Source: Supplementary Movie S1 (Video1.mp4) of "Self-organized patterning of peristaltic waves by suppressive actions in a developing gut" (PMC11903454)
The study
The authors film the caecum, a paired straight tube of the gut, from chicken embryos to ask where along it waves of contraction start and how those sites are set during development.

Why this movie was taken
It is part of the basic description of intact, untreated caeca. One embryonic day 10 caecum, cut from the main gut tract, lies free in culture medium at 36 °C under a stereo microscope. There is no stated fluorescent marker; the pale tissue is seen on a dark background. Single panel. The dashed line separates the proximal part (left) from the distal part (right). Images were taken every 1 s; the printed clock runs from 00:00 to 07:49, apparently min:s, which fits about 471 distinct frames. No scale bar is visible in the frames shown.

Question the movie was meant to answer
Where along the caecum do contractions begin, how often, and in which direction and how far, if at all, do they travel?

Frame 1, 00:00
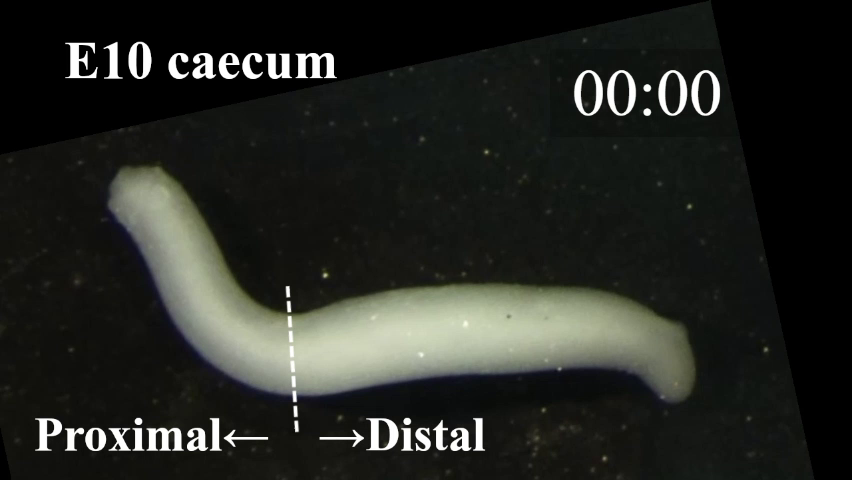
This is a gut tube able to contract by itself, an embryonic day 10 chicken caecum cut free from the main tract, so no wave can enter from the neighbouring gut. Its proximal end, blunt and ragged here, is where it joined the gut; the distal end is the blind tip, hooked in this specimen. The wall should hold an inner epithelium, mesenchyme, a ring of circular smooth muscle and an immature enteric nervous system, though none of these layers can be resolved in this unlabelled view.

In embryonic chick gut at about this age, contractions are known to be largely myogenic: calcium rises in smooth muscle, spreads between coupled cells and narrows the tube as a travelling ring. Interstitial cells of Cajal or their precursors may help set the pace. The movie asks where such rings arise, how often, and whether they travel towards the junction, the tip or both.

At the start the muscle looks mostly relaxed: the outline is smooth, with no sharp constriction on either side of the dashed boundary. The proximal arm is slimmer than the distal body, and the wall narrows just before the tip. These could be resting anatomy or mild contraction; a single frame cannot separate them.

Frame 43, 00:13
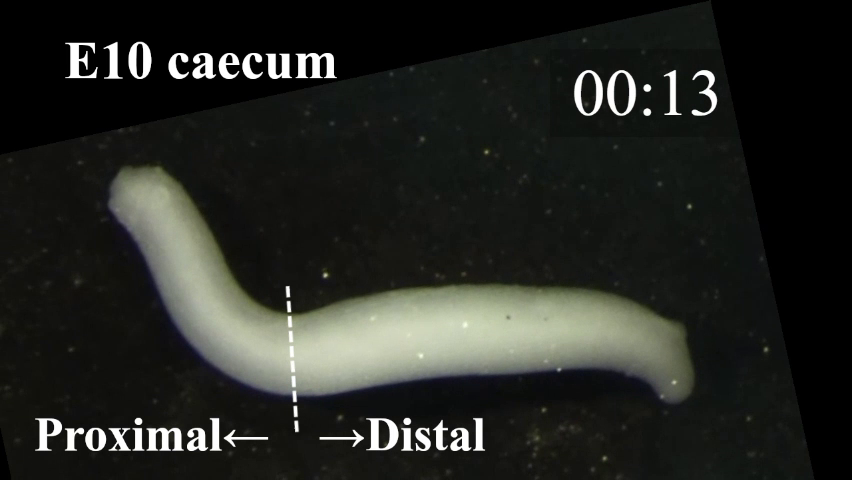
The proximal arm, the bend and most of the distal body stay quiet for these 13 s, but the blind tip is slowly changing shape. No ring of narrowing forms or travels on either side of the dashed boundary, and these parts keep their width to within about 1%. At the base of the hook, by contrast, the wall widens gradually by about 4%, and the wall just before it widens by about 1%, while the last part of the hook becomes slightly slimmer.

The tip muscle is therefore probably still relaxing from a contraction that began before the recording, perhaps one now finishing its run into the blind end. A slow turn of the hook could add to the change. At least part of the narrowing before the tip, left open at the start, is thus probably active, with resting shape explaining the rest.

Elsewhere the caecum does not contract continuously, and a pause here lasts at least 13 s. That muscle is probably waiting for a pacemaking site to reach threshold, although calcium signals too weak to deform the wall would be invisible in this unlabelled view. No origin or direction can be assigned yet.

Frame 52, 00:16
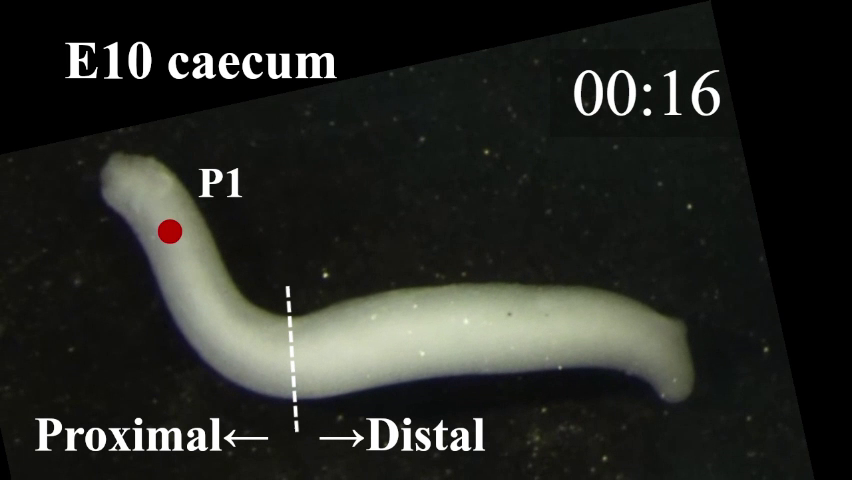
The circular muscle of the proximal arm has begun the first contraction, and the narrowing is already travelling tipward. At 00:14 the wall just below the cut end draws in by about 5%, and the rest of the arm is still wide. By 00:16 the narrowing has spread roughly two-thirds of the way along the arm, while its starting place has begun to relax and the end is pushed outward. The authors mark this region P1, the outermost part of the proximal caecum. The boundary, distal body and tip keep their width, so activity is so far confined to the proximal side.

Circular shortening would squeeze the soft wall and contents along the tube, which probably explains the outward push of the free end; a slight bending or tilt of the arm may add to it. Underneath, a cluster of coupled muscle cells has probably reached threshold and is exciting its neighbours in turn, although calcium is not measured here.

Because the origin lies next to the cut, the wave can run a long way only toward the tip. Whether it will cross the boundary cannot yet be read.

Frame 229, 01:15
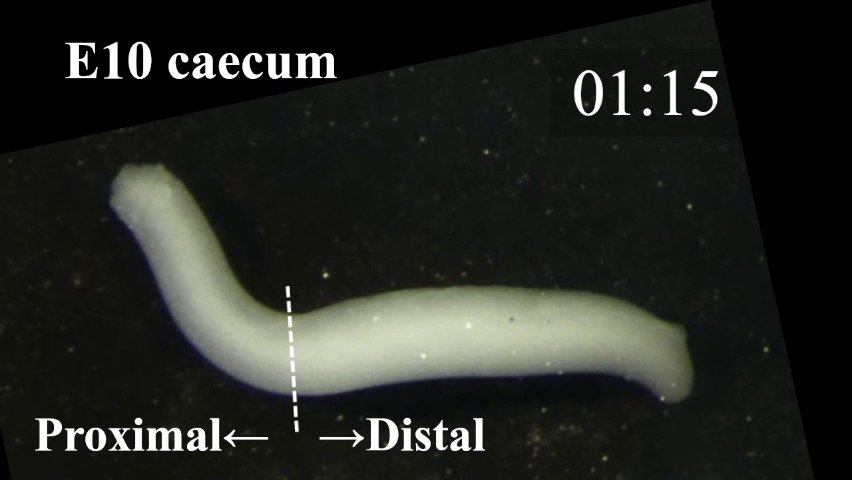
The contraction that began at P1 travels tipward, crosses the dashed boundary at about 00:20 and dies away about a quarter of the way along the distal body, leaving the caecum at rest again. The ring narrows the tube by 7–9% and is last clear at about 00:27. It moves only about half as fast beyond the boundary as in the arm. Ahead of it the distal wall widens by about 2% and lifts, probably because squeezed wall and contents are pushed forward and the tube bends. Behind it the cut end draws back as the proximal muscle relaxes.

No ring reaches the hooked tip. Excitation probably passed from muscle cell to muscle cell, slowed in the wider distal tube, then failed or became too weak to deform the wall.

By 00:46 only about 1% of narrowing remains, and to 01:15 neither side contracts again. With onset near 00:14, no second P1 event occurs for about a minute, so the muscle or its pacemaking cells probably need a long recovery between waves.

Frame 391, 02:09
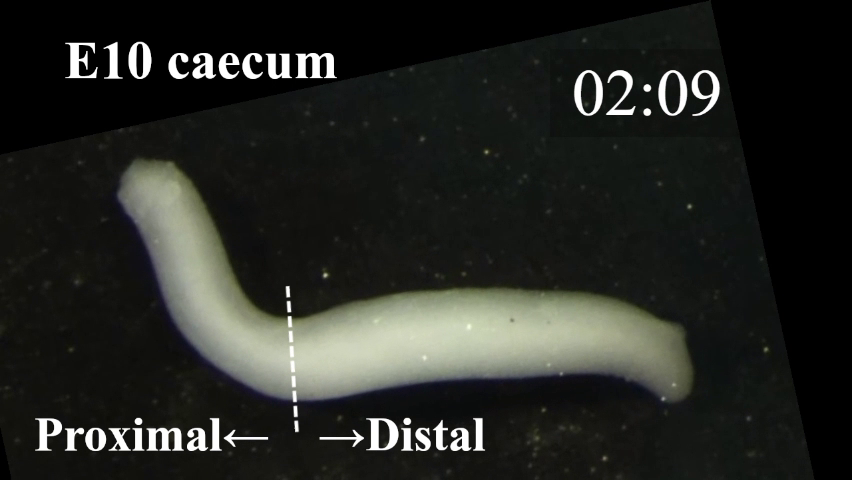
The proximal muscle stays at rest through 02:07, then starts a second contraction beside the dashed boundary. A slight narrowing appears there at 02:08, and by 02:09 the wall of the bend has drawn in by about 6–7%, while the arm below the cut end and the distal body keep their width. The cut end has moved outward and toward the distal side, and the bend is pushed slightly the opposite way. The hooked tip keeps its shape.

The outward push of the cut end resembles the first P1 event, but here the muscle under that end is not shortening. Contraction in the bend probably squeezes the soft wall lengthwise and tilts the free arm from a distance, so movement of the cut end alone does not show where a wave starts.

A different group of muscle cells from P1 has therefore probably reached threshold first. The two proximal onsets are about 114 s apart, which suggests slow pacemaking, although two events cannot show a regular rhythm. Whether this excitation will cross into the distal caecum is not yet visible.

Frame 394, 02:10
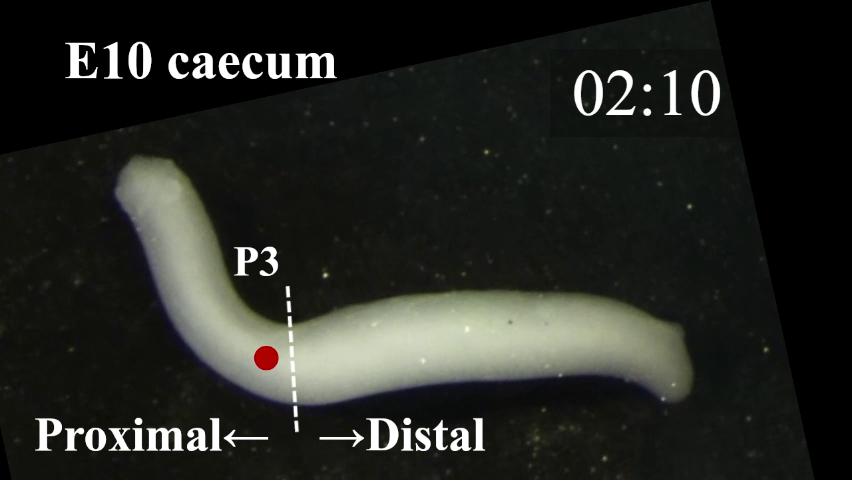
The second contraction, which the authors now mark P3 on the proximal side of the boundary, spreads first toward the cut end. At 02:10 the wall at the bend is narrowed by 7–8%, and the narrowing now covers more than half of the arm from the boundary side. The distal wall next to the boundary has not narrowed and is even about 1% wider.

In this second the bend moves further outward and its inner curve deepens. The arm nearest the cut end is slightly widened and its end is pushed away, probably by wall and contents squeezed ahead of the front. Surface spots on the neighbouring distal body shift a little toward the boundary, and the tip stays put.

The proximal caecum thus has at least two places where contraction can begin, P1 near the cut end and P3 in the bend. Both probably hold pacemaking cells, or muscle close to threshold, and whichever fires first sets the direction of the wave: here toward the cut end, opposite to the first event. A second front toward the tip is possible but has not crossed the boundary.

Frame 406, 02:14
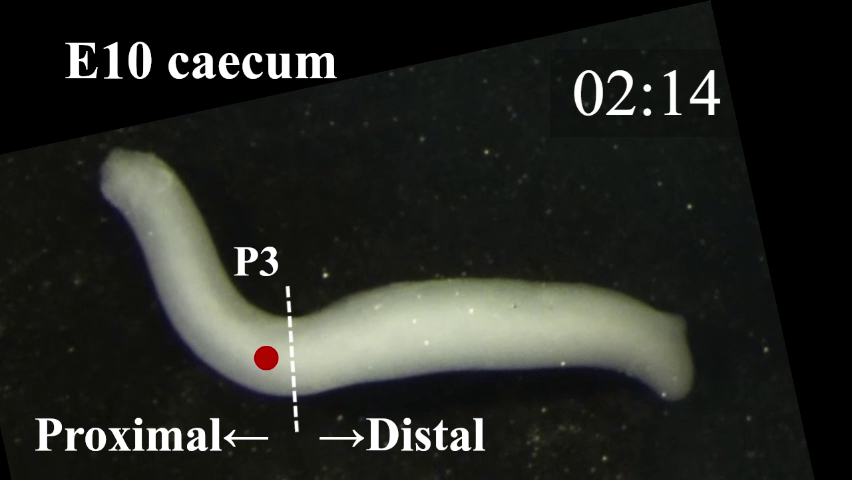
The second contraction spreads both ways from P3. Toward the cut end the narrowing reaches the end of the arm by about 02:12, only 3–4 s after it began, and the end is pushed outward, away from the distal body. Toward the tip the front crosses the boundary at about 02:12, and by 02:14 the wall there and just beyond it is narrowed by 6–8%. This leaves a steeper shoulder where the tube meets the still-wide distal body. The arm is already beginning to regain width.

The rest of the distal body lifts and its surface spots shift slightly tipward and toward the upper edge, suggesting a slight roll. Its wall widens by 2–3% ahead of the front, so it is probably being carried and distended passively. The hooked tip keeps its shape.

Coupled muscle cells could pass excitation equally well either way, which would explain the two-way spread. It also explains why the first event, born beside the cut, seemed to run one way only. In the embryonic chick caecum such bidirectional waves are common at E8 and become less so by E12 (PMC8874353).

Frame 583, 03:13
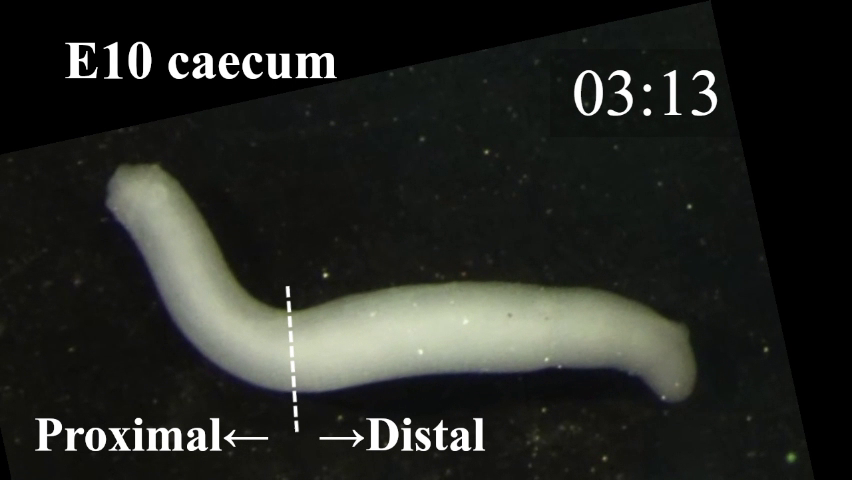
The P3 wave dies about a third of the way along the distal body, and after a quiet spell the distal muscle starts a contraction of its own that spreads both ways. The P3 ring is last clear at about 02:20, and the arm and boundary then regain their width. No ring goes on to the tip.

The caecum stays at rest for about half a minute. From about 02:52 the wall before the hook draws in where the authors mark D4, reaching about 9% at 02:59. The narrowing then splits. One front creeps toward the boundary and by 03:11 stands about 60% of the way along the distal body; the other passes into the hook, which becomes slimmer and more bent. By 03:13 the wall at D4 has largely regained its width between them, while the proximal arm and boundary stay still.

After so long a pause, D4 is unlikely to be a late arrival of the P3 wave, so the distal muscle can probably initiate its own contractions. The D4 front toward the boundary moves four to five times more slowly than the proximal waves did in the distal body. Coupling or excitability is therefore probably weaker near the tip.

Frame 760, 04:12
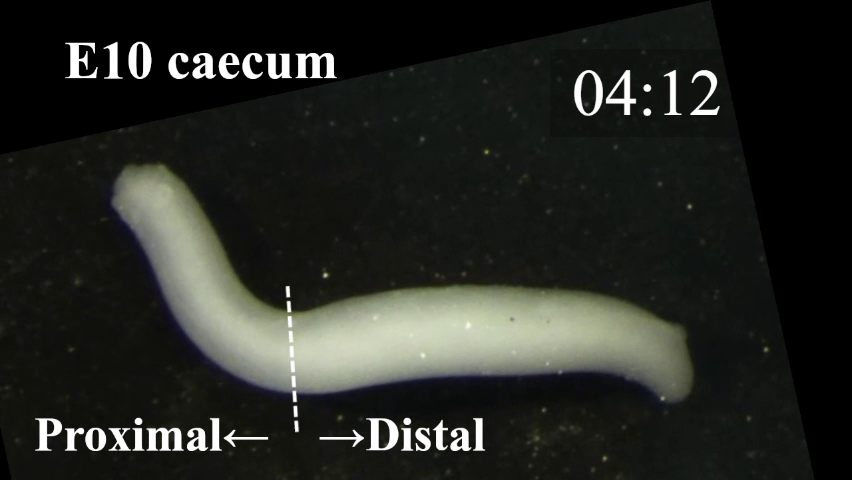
The distal muscle fires again at D4 by 03:16, only about 22 s after the first D4 onset, and this second contraction also creeps toward the boundary before it dies. The wall at D4 is drawn in by about 7% near 03:23. Its front moves slowly away from the tip and stops by about 03:31, short of the place the first one reached. The first wave is meanwhile ending at both ends: its boundary-side narrowing stalls and fades from about 03:15, and the end of the hook is slimmest around 03:20–03:24, so its other front probably ran into the blind tip.

Muscle at D4 can thus contract again within about 22 s. The second wave's shorter run fits tissue that has not fully recovered, although one pair cannot prove it. Neither front enters the near half of the distal body, and the boundary never narrows. Excitation probably fades within the distal body, although its calcium could spread further than the shape change.

By 03:42 the outline is almost smooth, with 2–3% of narrowing left that relaxes over the next half minute. To 04:12 no new ring forms. The distal body settles slightly and the cut end edges toward the distal side, too gradually to separate slow relaxation or drift from a new contraction.

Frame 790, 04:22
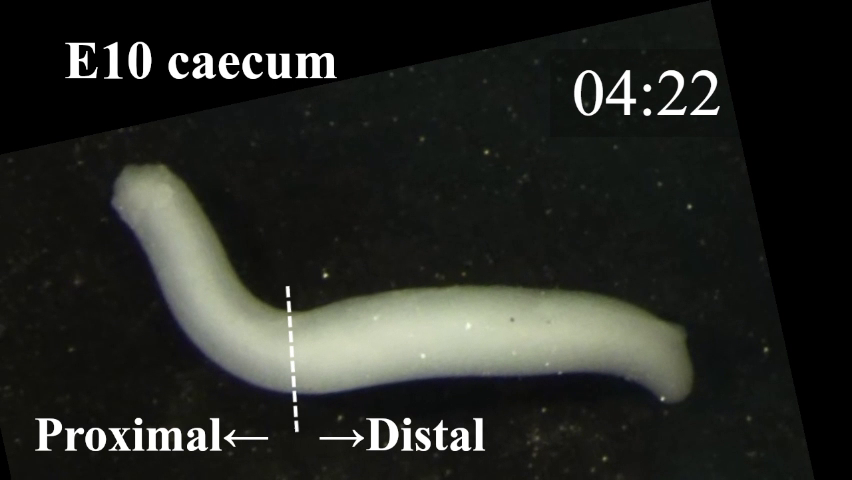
The circular muscle stays at rest along the whole caecum for these 10 s. The wall at P1, at P3 beside the boundary and at D4 before the hook keeps its width, and neither the cut end nor the surface spots on the distal body move noticeably. The earlier contractions took several seconds to build and fade, so one of similar size would have shown here.

The cut end's gradual movement toward the distal side has not continued or grown into a narrowing. This weakens the idea that it was the start of a new contraction and favours slow relaxation or drift.

The visible quiet since the last D4 event now lasts about 40 s from 03:42, longer than the roughly 20 s between the two D4 marks. The distal site therefore does not keep firing at that short interval; the two may have been a brief pair. Its cells are probably recovering or below threshold, though weak calcium activity would not show.

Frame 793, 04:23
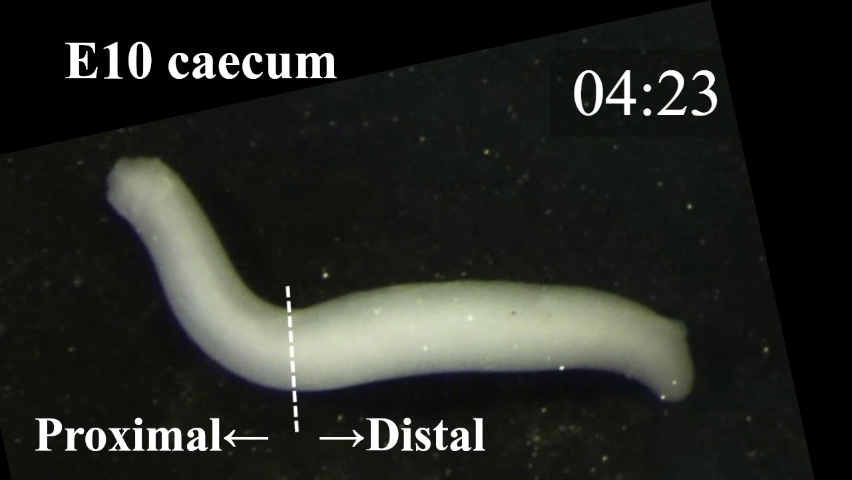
The muscle near the cut end starts a new contraction, ending the quiet period abruptly. Within one second the wall of the outer arm draws in by about 5%, leaving a clearer shoulder under the end, and the cut end is pushed outward along the arm's axis. The inner part of the arm, the bend and the boundary keep their width, so the origin lies in the region of P1 and not at P3. The distal body lifts without narrowing, and its surface spots ride further than its outline, so it probably bends and rolls passively. The hooked tip stays put, as do specks in the surroundings, which rules out a simple shift of the view.

The distal body moves before any narrowing reaches it, which shows how readily local shortening tilts and pushes the whole free tube. Circular shortening probably squeezes the soft arm lengthwise, as in the two earlier proximal events.

About 134 s separate this onset from P3, again suggesting slow proximal pacemaking with a changing lead site. The narrowing has not yet visibly travelled.

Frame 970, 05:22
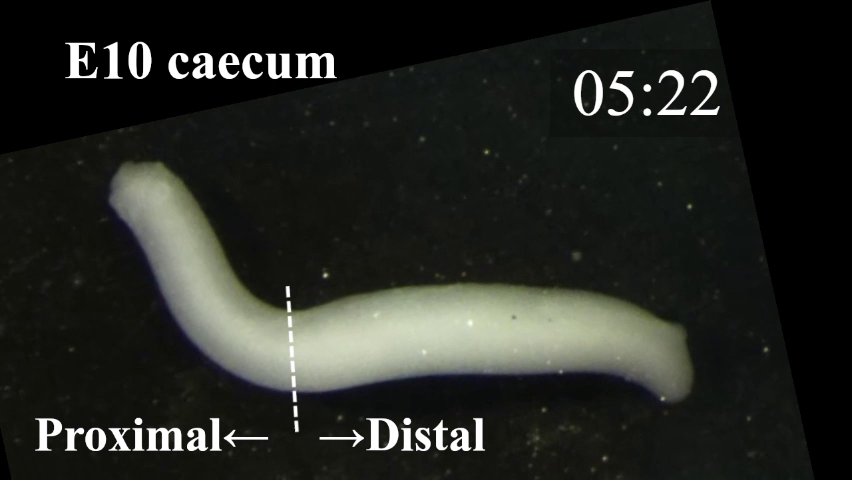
The proximal contraction that began at 04:23 travels across the boundary, dies in the distal body and leaves the caecum at rest. The authors mark its origin as P1, in agreement with the narrowing that began under the cut end. The ring crosses the boundary at about 04:29 and is last seen about a third of the way along the distal body at 04:38, with the wall ahead lifted and slightly distended. Nothing reaches the hooked tip. This repeats the earlier pattern: quick passage along the arm, slower travel beyond the boundary, then failure well short of the tip, probably because coupling or excitability falls off there.

From 04:52 to 05:22 the muscle shows no new contraction, while the cut end settles back gradually as the arm relaxes.

Proximal contractions have now started about two minutes apart, in the order P1, P3, P1. The proximal muscle therefore probably shares a slow recovery or pacing time, while the site that reaches threshold first can change. All three waves crossed into the distal caecum, so the boundary itself does not normally block them.

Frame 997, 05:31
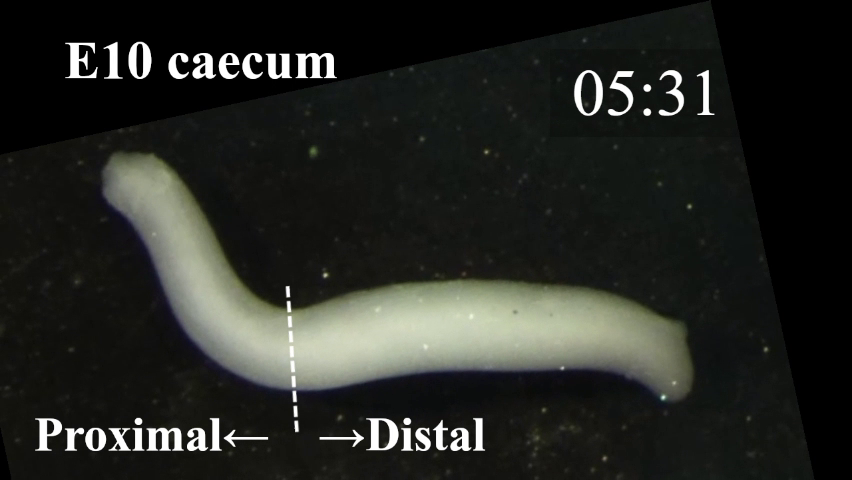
The proximal muscle stays at rest until 05:29, then starts a fourth contraction near the cut end. At 05:30 the wall of the outer arm draws in by 3–4%, and by 05:31 by about 6%, with the front now about halfway along the arm. The cut end is pushed outward over the same time. The inner arm and the boundary keep their width, so the origin lies in the P1 region.

The distal body lifts without narrowing and its surface spots ride further than its outline, so it is probably bending and rolling passively; the hooked tip holds its position. Circular shortening in the outer arm probably squeezes the wall lengthwise and tilts the tube, as in the earlier proximal events.

This onset follows the last by only about 67 s, so a two-minute recovery is not a fixed limit. The same region near the cut end can probably re-excite sooner, with threshold reached at irregular times. Whether this wave will cross the boundary is not yet visible.

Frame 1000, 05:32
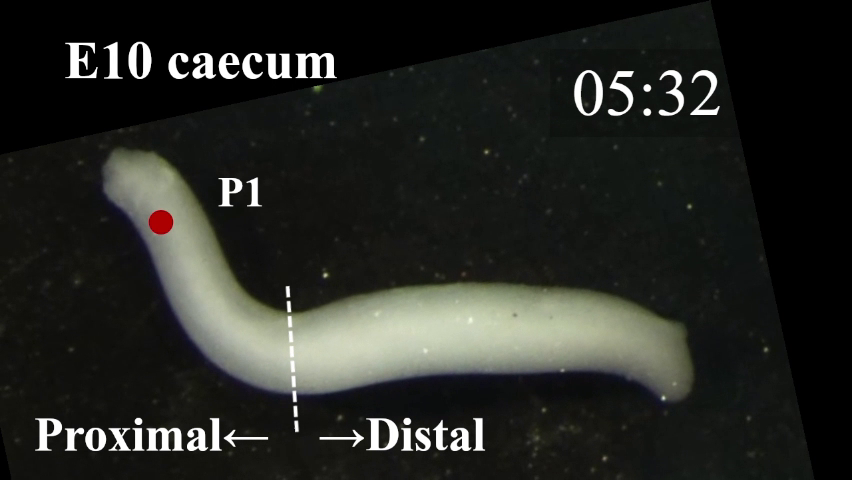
The fourth proximal contraction, now marked P1 by the authors, is travelling along the arm toward the boundary. In one second the narrowed front advances from about halfway to roughly two-thirds of the way along the arm, with the wall behind it drawn in by 6–7%. The cut end is pushed slightly further outward and the bend beside the boundary moves the opposite way, so the arm is being extended at both ends, probably because circular shortening squeezes its soft wall lengthwise.

The boundary and neighbouring distal body move together without losing width, so no ring has arrived there. The distal body's lift has partly reversed as the bend pushes outward, which supports passive bending.

The proximal order is now P1, P3, P1, P1. With about 67 s between the last two, the same region can probably recover in roughly a minute, though its firing is irregular. Whether the wave enters the distal caecum is not yet visible.

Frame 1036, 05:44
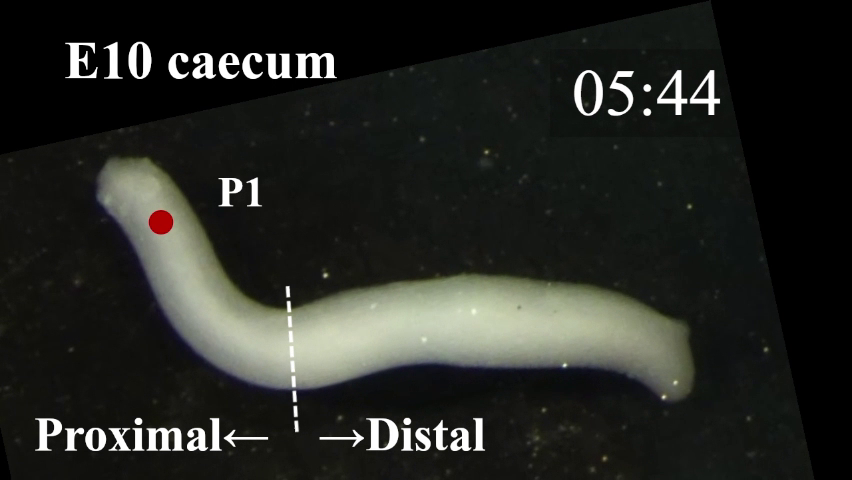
The muscle contraction from P1 travels tipward across the boundary into the distal caecum. The bend dips outward until 05:34. By 05:38 a steeper shoulder stands just beyond the boundary, where narrowed wall meets the still-wide body. That shoulder moves steadily along the body, and by 05:44 a waist of about 8% on both edges lies about a third of the way to the tip. It crosses the stationary surface spots rather than carrying them along, so it is a moving zone of circular shortening and not just bending.

Behind it the muscle relaxes: the cut end draws back from 05:36 and the arm regains thickness. Cells ahead are probably excited through coupling to those behind, while recently active cells are probably too refractory to fire back.

The front crosses about a third of the distal body in roughly 8 s, about half its pace in the proximal arm. The first three proximal waves faded at or before this point, whereas this one is still strong. The hook keeps its shape, so arrival there is still open.

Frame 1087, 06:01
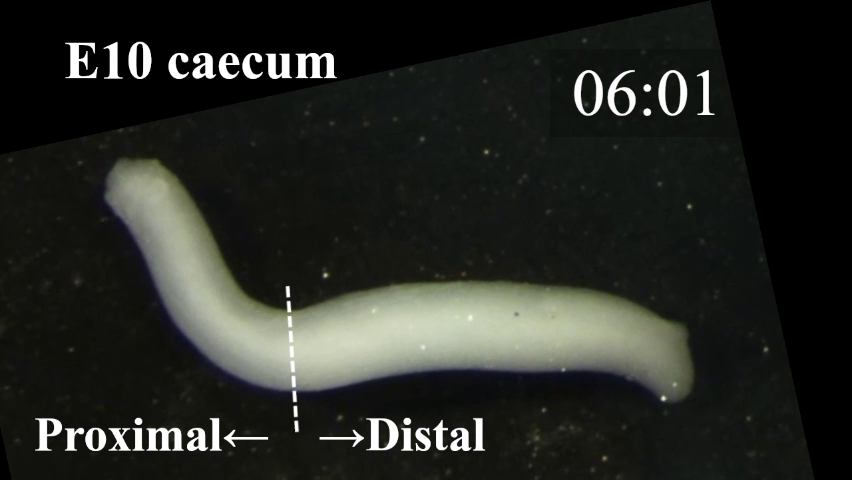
The P1 wave runs on to about the middle of the distal body, stalls there and fades in place. The waist deepens to about 9% at 05:48 and its front stops by 05:50 roughly halfway between boundary and tip. It then weakens without moving on, to about 4% at 05:56 and 3% at 05:59, so a trace of narrowing is still present when the rest of the tube has recovered. The wall beyond stays slightly distended and the hook keeps its shape, so the visible contraction did not reach the blind tip. This is further than the first three proximal waves went.

A wave that is still strong when it halts suggests that excitation fails rather abruptly in the mid-distal muscle, perhaps through weaker coupling or excitability, although calcium may have spread further without deforming the wall. The lingering waist is probably slow relaxation of the muscle excited last.

The distal body drops back within about 6 s and its surface spots roll back with it, as passive recoil would predict. The cut end creeps toward the distal side until 06:01, so the arm settles more slowly. No new ring has formed elsewhere.

